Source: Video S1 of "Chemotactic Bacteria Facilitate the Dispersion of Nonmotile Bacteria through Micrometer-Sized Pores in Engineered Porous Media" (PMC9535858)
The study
The authors mix pollutant-degrading bacteria that do not swim (Mycobacterium gilvum VM552 or Sphingobium sp. D4) with a flagellated, chemotactic swimmer, Pseudomonas putida G7, and study how the cells move in open liquid, through membrane pores and in narrow microchannels.

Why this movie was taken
It is part of the cell tracking in bulk liquid, without pores or channels. M. gilvum VM552 was stained with acridine orange (green fluorescence) before mixing; P. putida G7 was not deliberately stained, so that the two could be told apart. The methods give a 1:1 mix in phosphate buffer. Single panel, inverted microscope, fluorescent light. The methods describe clips under 5 s at 35 frames per second, 0.173 µm per pixel; no clock or scale bar is printed, and this file's playback speed and scale may differ. Many frames are repeats.

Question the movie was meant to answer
How do the stained cells move in liquid when P. putida G7 is present?

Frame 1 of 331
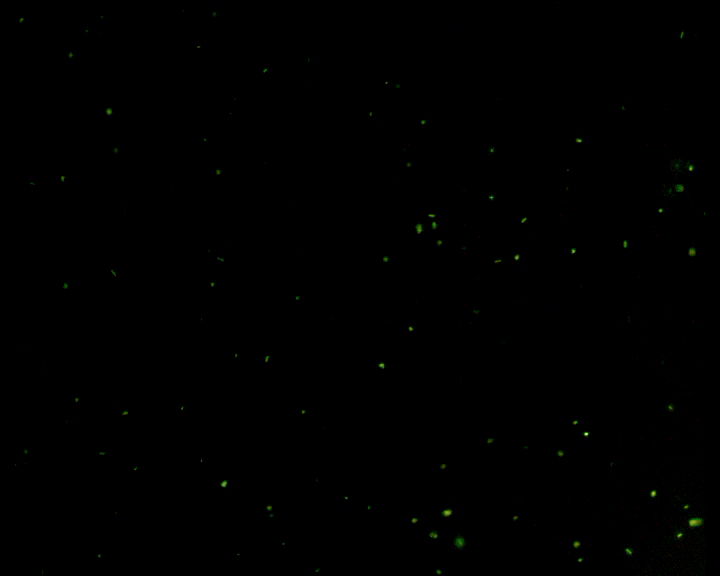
Two bacteria with opposite ways of moving share this drop of phosphate buffer. Mycobacterium gilvum VM552 has no flagella, so thermal jostling, liquid flow or a push from another cell must carry it. Pseudomonas putida G7 swims by rotating its flagella, and swimmers in general stir the liquid around them. The experiment asks whether that stirring, or direct contact, moves the mycobacteria beyond Brownian wobble and drift. Drift should carry neighbours the same way, whereas a swimmer's push should displace cells individually.

Acridine orange, which binds nucleic acids, marks the mycobacteria, and dozens of labelled cells lie scattered through the liquid, mostly apart. Some show as short rods. The larger, brighter bodies, such as the block-like one near the field's edge, are probably small clumps, since the waxy mycobacterial envelope favours sticking, though defocus also enlarges cells. Dimmer, blurred cells probably lie above or below the focal plane, as expected in bulk liquid.

P. putida cannot be identified here: unstained swimmers should be nearly dark, although dye released by the mycobacteria could label some, so a bright cell is not certainly a mycobacterium. This single frame sets starting positions and says nothing yet about motion.

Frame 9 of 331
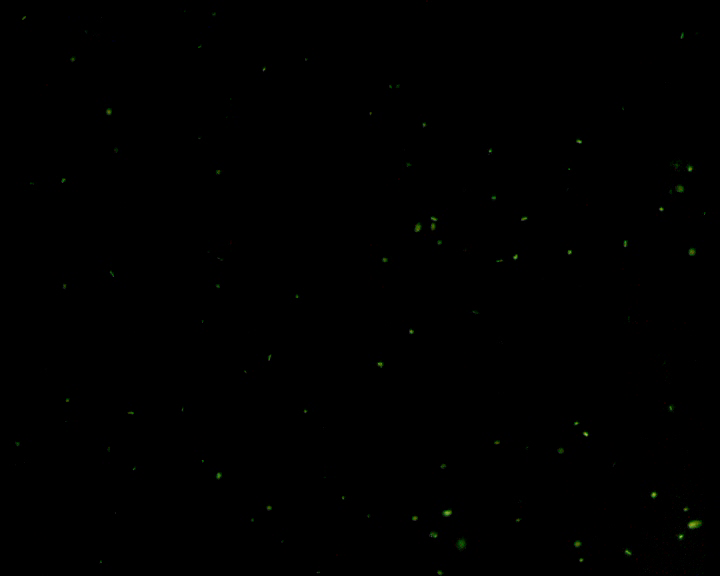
Individual cells are now moving independently, so a flow carrying the whole field cannot be the main cause. In the lower half of the field, a bright labelled cell moves steadily up and left by between one and two of its own lengths. Well above it, a faint cell slides down and right by about three rod lengths, and another faint one, lower down, travels left. Each keeps its heading over successive frames, which Brownian jostling does not favour over so short an interval, although most other labelled cells barely shift.

The bright mover could be a mycobacterium carried by liquid stirred by nearby swimmers, or pushed by one of them. The small, dim movers could equally be P. putida that picked up leaked dye and swim themselves. No contact is visible, so the cause stays open.

The presumed clump near the edge and its three neighbours all shift slightly downward, more like gentle local flow than separate pushes. Its outline is now a slightly tilted oval, so the earlier block shape was probably partly compression; any rotation so far is small.

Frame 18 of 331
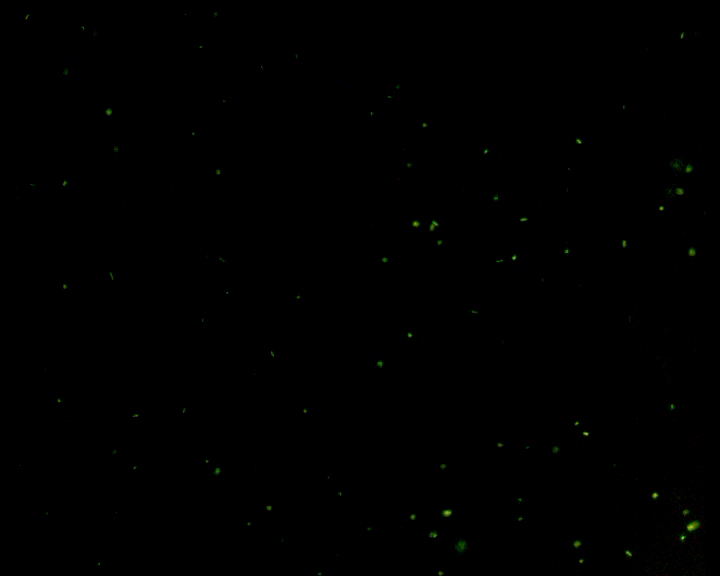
Some cells keep travelling on headings of their own while others hold still, as expected if motion comes from separate swimmers or pushes rather than one current. Near the upper left, one labelled cell moves down and left by roughly two body lengths and dims, probably leaving the focal plane, while a bright neighbour stays put. Lower down, two cells move in opposite directions, one left and one right. Stationary cells may be stuck to the glass, so the opposed movers are the stronger argument against bulk flow. Whether they are pushed mycobacteria or dye-stained *P. putida* remains open.

In the middle of the field, two labelled rods draw together as one turns toward the other. They could be touching, or overlapping at different depths.

The large clump turns further and its neighbours again shift downward, but their sideways shifts differ, so weak local flow is probably combined with Brownian wobble or individual disturbances.

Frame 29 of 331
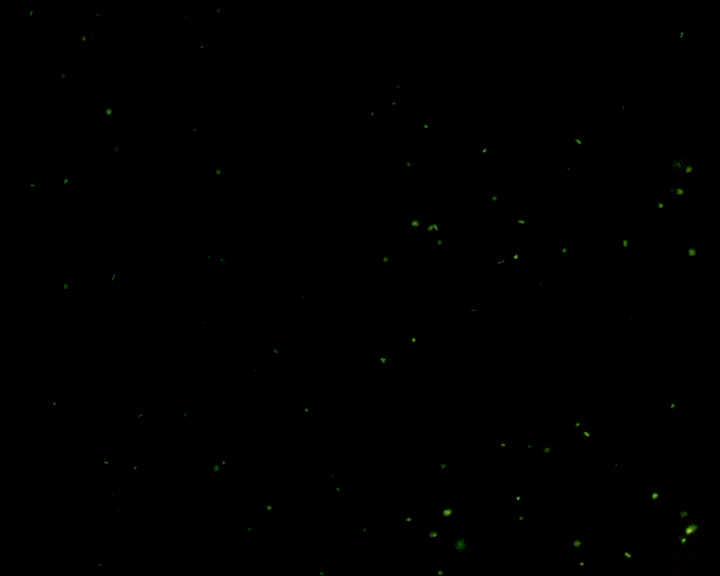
Close passage alone does not seem enough to carry a cell away. Toward the lower left, a small labelled cell runs right by about two and a half rod lengths, passes a larger labelled body and keeps its heading, while the larger body shifts only slightly upward. Such a directed run could be self-propulsion by a dye-stained *P. putida*, but a mycobacterium carried by an unseen swimmer or a local current could look the same. The two may also lie at different depths and never have interacted. Farther left, another small cell travels down and left.

The joined rods in mid-field stay together in a V, which favours contact over chance overlap; waxy mycobacterial surfaces could hold them.

The large clump and its two nearest companions keep moving down-field, with differing sideways shifts, but the third neighbour, farther off, barely moves. Any flow there is therefore quite local, or that cell is held at a surface. Most labelled cells elsewhere only wobble or turn, as Brownian motion predicts.

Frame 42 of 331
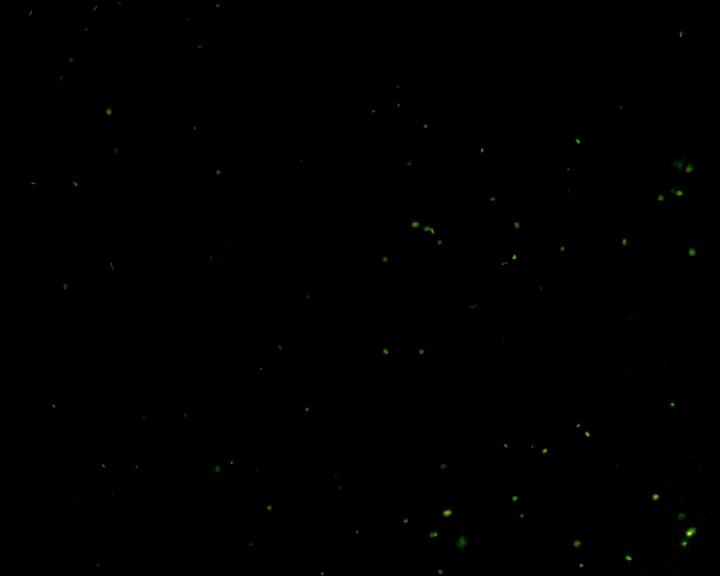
Neighbouring cells now travel in opposite directions, so whatever moves them acts over only a few body lengths. Near mid-field, one bright labelled cell climbs steadily while its neighbour, which started higher, descends and broadens, probably leaving focus. Both edge right, so they draw level about five rod lengths apart. An unseen swimmer passing between them could set up such opposed flow, but two cells moving independently would look the same, and no contact is visible.

Farther away, a small cell near the upper left runs down and left for several body lengths. Another below it moves right while its neighbour stays put. The cell that passed the larger body still edges right but slows to about a third of its earlier pace. Fading local flow, or a push that has ended, now explains it as well as self-propulsion does.

The V-shaped pair opens into a flatter bend without separating, as rods joined at a flexible contact would. Nearby, a rod turns from sideways to nearly upright with little travel, which Brownian rotation or weak local shear could explain. The large clump and its two close companions continue their local downward drift.

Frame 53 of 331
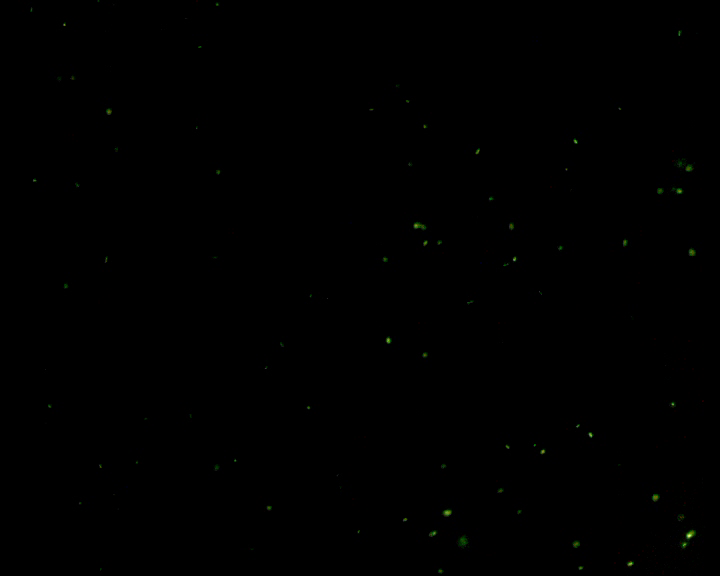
The bent pair in mid-field comes apart with its two rods moving opposite ways, so the earlier reading of a flexible, sticky joint now looks too strong: the rods were either held weakly or only overlapped at different depths. The outer labelled cell first edges away, then speeds up and moves down by about two body lengths. The inner rod meanwhile swings left by about one length and comes up against a bright body that has hardly moved, forming a new pair by contact or overlap. One local disturbance could have parted the rods, either from a passing unseen swimmer or from the outer cell's own flagella if it is a dye-stained *P. putida*.

Farther down, another labelled cell starts almost still, then accelerates left and upward as it dims, probably leaving focus. Its nearest neighbour shifts the same way but much less, so the drive is local rather than confined to one cell.

The climbing mid-field cell keeps rising and sharpens into a bright, elongated body, probably entering focus, while its neighbour descends more slowly. Their unequal speeds weaken the case for a single swimmer driving both. The large clump continues its slight descent.

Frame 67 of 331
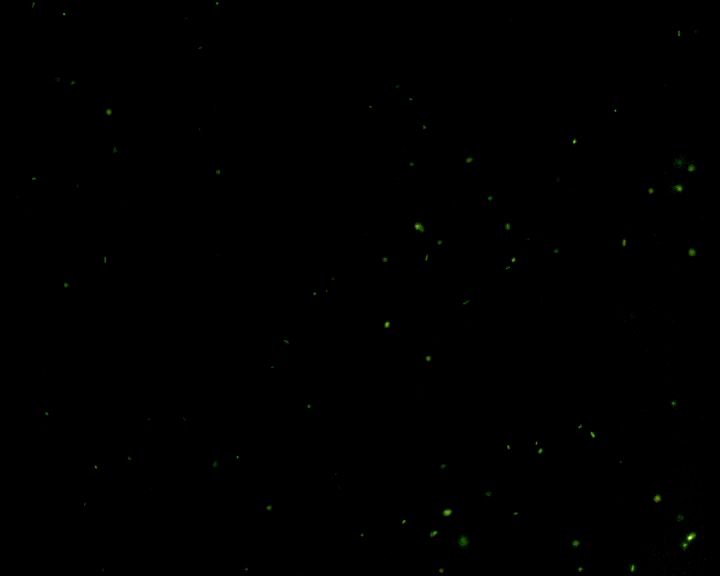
Several travelling cells now move in bouts, so whatever drives them comes and goes. The labelled cell that left the bent pair keeps moving down but slows sharply, turning from a compact spot into a slender upright rod. Near the right side, a cell shifts left and then almost stops, while its neighbours stay nearly put. The bright climber rises, pauses with a rounder outline, then rises again as it lengthens. Bacteria cannot coast in water, so slowing means that the force or local flow has weakened. Passing swimmers could do this to mycobacteria, but dye-stained *P. putida* that stop and turn would look similar. Another cell keeps travelling throughout, going left and then down.

In mid-field, the rod that met the bright body swings around it while that body holds its place, as a rod touching a surface-held cell might. The large clump descends faster than its lower neighbour and narrows the gap, which weakens my earlier reading of one shared local flow.

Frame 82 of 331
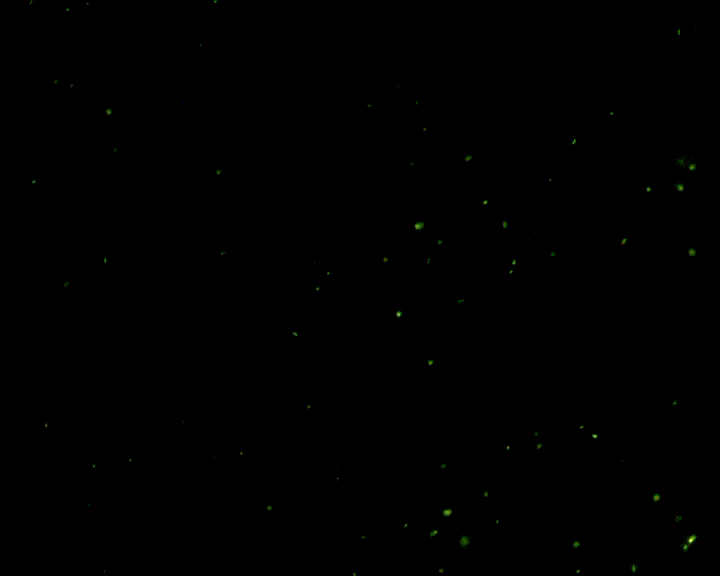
Some travelling cells now seem to share local liquid movement. The bright climber in mid-field and a labelled rod well to its left move up and right at similar speeds, while a small cell between them creeps the same way. This weakens my earlier reading that forces reach only a few body lengths. To their right, several cells drift slightly left, so the flow, if real, changes direction across the field. Others hold still, perhaps at other depths or on the glass.

Flow cannot easily explain every mover. Near the bottom, a dim cell runs left and slightly down for several body lengths while brighter neighbours barely move, which fits a dye-stained *P. putida* or a mycobacterium driven by an unseen swimmer. In a nearby pair, the upper cell rises faster than the lower and fades, widening their gap.

The mid-field pair keeps rotating without separating, supporting contact. The large clump and its lower neighbour now descend almost together, by attachment or shared flow.

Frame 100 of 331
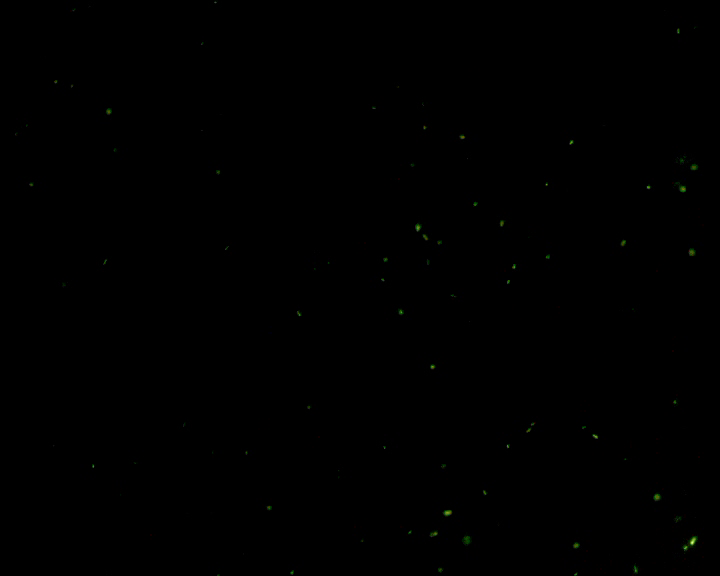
The mid-field pair separates, so my earlier reading of lasting contact was too strong. Its right-hand body first swings below its partner, then moves clear down and right as a distinct rod, while the partner holds nearly still. The pair was weakly held or merely overlapping. The rod's selective departure fits an unseen swimmer's push or its own flagella, if it is a dye-stained *P. putida*.

Local shared movement now shows best to the left of the bright climber. The rod there and two small cells just above it all rise, the rod and one small cell by about three rod lengths, and both small cells fade. A patch of upward flow would explain this more simply than three separate pushes. The climber itself almost stalls, so the patch does not reach it or it lies at another depth. Several cells on the right still creep left, so weak local flow may persist there.

A labelled cell above the separating pair climbs steadily, and farther down one cell closes on its neighbour as both move up and left. The large clump shifts down and right without its lower neighbour, making firm attachment less likely.

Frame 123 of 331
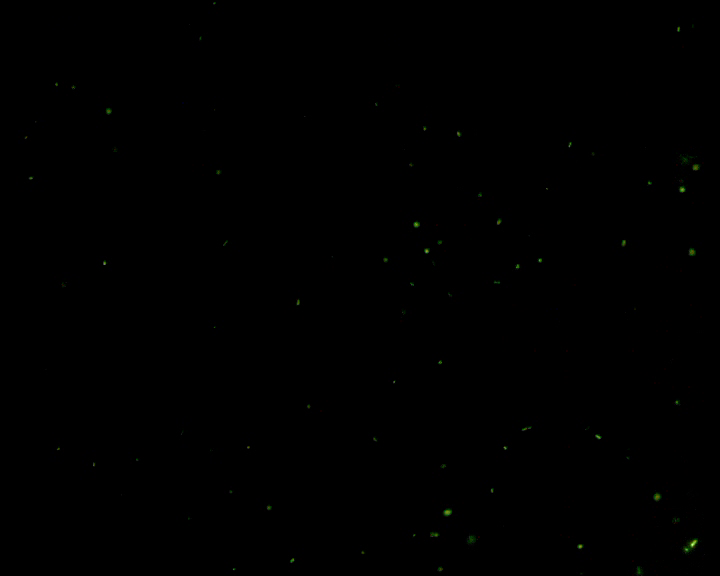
A small labelled cell in mid-field gives the clearest directed movement here. It runs right for four to five rod lengths, slowing moderately on the way. The cell just above its starting point stays put, but that cell has held its place since the start and is probably stuck to the glass, so its stillness does not rule out a local current. A dye-stained *P. putida*, or a mycobacterium carried by an unseen swimmer or by flow, all remain possible.

The rod that left the mid-field pair keeps descending and becomes a compact, bright spot, probably by tipping end-on, while its former partner barely shifts. Nearby, one cell dims almost in place and another appears and brightens, so cells probably also move through the focal plane, hidden from sideways tracking.

Farther down, two rods aligned end to end swing from steep to nearly level and lie almost touching. They could be weakly linked and turned by thermal motion or shear, or simply drifting side by side. The large clump and its lower neighbour again descend together, reviving attachment or shared flow as explanations.

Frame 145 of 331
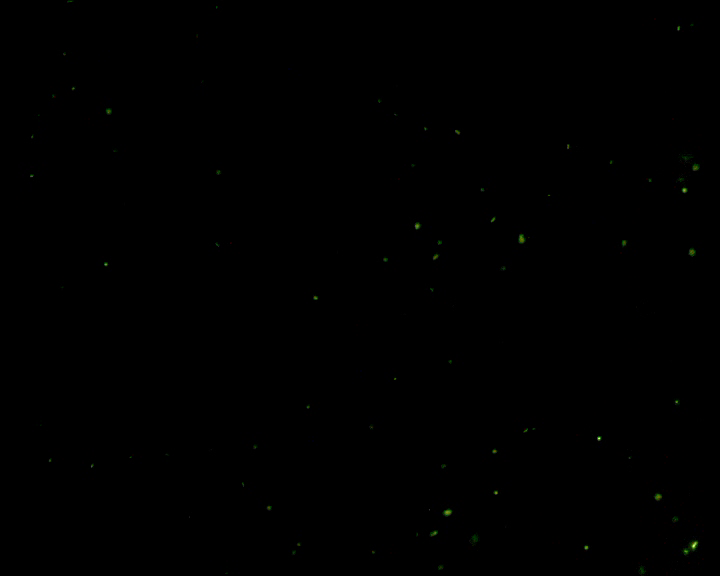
Two labelled cells in the upper mid-field meet, then move together, the best candidate so far for transport through contact. The left one is already climbing before they touch, while the other closes in from the right. Then both turn upward and speed up, travel about two body lengths side by side, and merge into one larger, blurred body. One may be a dye-stained *P. putida* pushing or dragging a mycobacterium. However, contact did not start the climb, and a dim rod a few lengths to the lower left also rises over the same frames by about two lengths. A local upward current or an unseen swimmer carrying all three fits as well, and the pair may merely overlap at different depths, so neither attachment nor cargo is established.

Away to the lower left, a small cell runs right, fastest midway, then almost stops, another sign of intermittent driving. Farther left, a rod also drifts right and slows as it shortens to a spot, probably tipping end-on.

The end-to-end rods draw apart until a clear gap about as wide as a short cell separates them, and the gap between the large clump and its lower neighbour also widens. Firm attachment now looks unlikely in both.

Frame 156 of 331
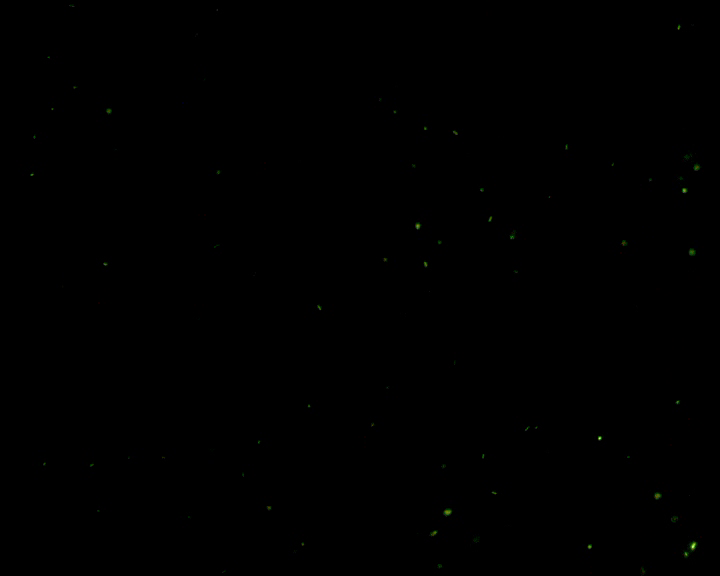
The upper mid-field pair stops its joint upward run, which weakens it as a case of sustained cargo transport. The merged body resolves into a bright spot and a dimmer part that drift slowly left while dimming, so the partners stay close but probably leave focus. A swimmer could have stopped driving them, or the earlier flow could have died down; attachment remains unproven. The faint cell below that rose with them now moves right as the pair goes left, so a single current no longer explains both.

Two other labelled cells also move left and down, slowing as they turn into upright rods, while close neighbours barely shift. To the left, a compact spot descends and lengthens into a slender rod. These turns fit Brownian or flow-driven rotation accompanying transport, but do not distinguish mycobacteria from dye-stained *P. putida*. In mid-field, a small cell creeps left, then accelerates downward and fades.

The large clump almost stalls while its lower neighbour turns and moves away, and the end-to-end rods stay apart, further evidence that neither pair was firmly attached.

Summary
Non-flagellated *M. gilvum* VM552 should move only by Brownian motion, liquid flow or pushes, whereas *P. putida* G7 rotates flagella and can swim or stir liquid. The movie shows a mixed response. The notes run to frame 156 of 331; with no clock, frame numbers are the only safe times.

From frame 9, some labelled cells travelled one to three body lengths on separate headings while most hardly moved. By frame 42, neighbours moved in opposite directions, and by frame 67 several cells were stopping and starting. These patterns fit short-lived, local driving. The field as a whole did not drift, but between frames 67 and 100 some separated cells moved alike, most clearly three close neighbours that rose together by frame 100. Pairs formed and broke: by frame 53 the bent pair parted and its inner rod met another body, which it left by frame 100. Another pair met and ran upward together for about two body lengths by frame 145, then stopped by 156. The large clump crept down-field and turned from nearly level to steep between frames 1 and 156.

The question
The movie answers the question partly. Labelled cells moved unequally: some made directed, intermittent runs in different directions, while others wobbled, drifted or stayed put. Frames 29, 42 and 123 show the directed runs best, and frame 67 shows the stopping and starting. Among mobile cells, mean squared displacement grew as roughly the 1.6 power of time over 4 to 16 frames, against 1 for simple Brownian motion, and successive six-frame steps tended to keep their heading. This argues against one bulk current or Brownian motion alone, although altered playback could smooth some paths. It does not show that *P. putida* moved the mycobacteria. The background is cut to black, so unstained swimmers would be hidden. In the matching Sphingobium film, whose background is kept, many dim rods, probably *P. putida*, change place among the bright cells. Leaked dye may also have labelled some swimmers, and there is no mycobacteria-only comparison here. Frame 145 is the best candidate for contact transport, but one partner was climbing before contact and a nearby cell rose too, so local flow fits as well. Speeds need a confirmed frame interval and scale.

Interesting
First, about a dozen labelled cells hold position for most or all of frames 1 to 156 while neighbours travel. They are probably stuck to the glass, perhaps through waxy envelopes (fairly confident). Focusing at several depths or coating the glass would test this; including stuck cells would lower measured motility.

Second, the large clump turns mostly one way while drifting, with a smaller neighbour close throughout. Local shear could turn it, or swimmers striking one side could (low confidence, since it is one clump). Their changing spacing argues against a firm joint. Tracer beads beside clumps, with live and flagella-less *P. putida*, would separate these causes.

Third, all of these stationary cells fade in place, to a median of about 60% of their starting brightness by frame 156 and a third by frame 325. So widespread a loss probably means that acridine orange is bleaching (fairly confident), although a dimming lamp would look the same. Two cells at the left fade much faster, one to about a tenth by frame 156, so they may also have left focus. Bleaching makes dim cells drop out of tracking, and light could damage stained cells. Fixed, glued cells under the same light would measure bleaching, and varying the light dose would test damage.

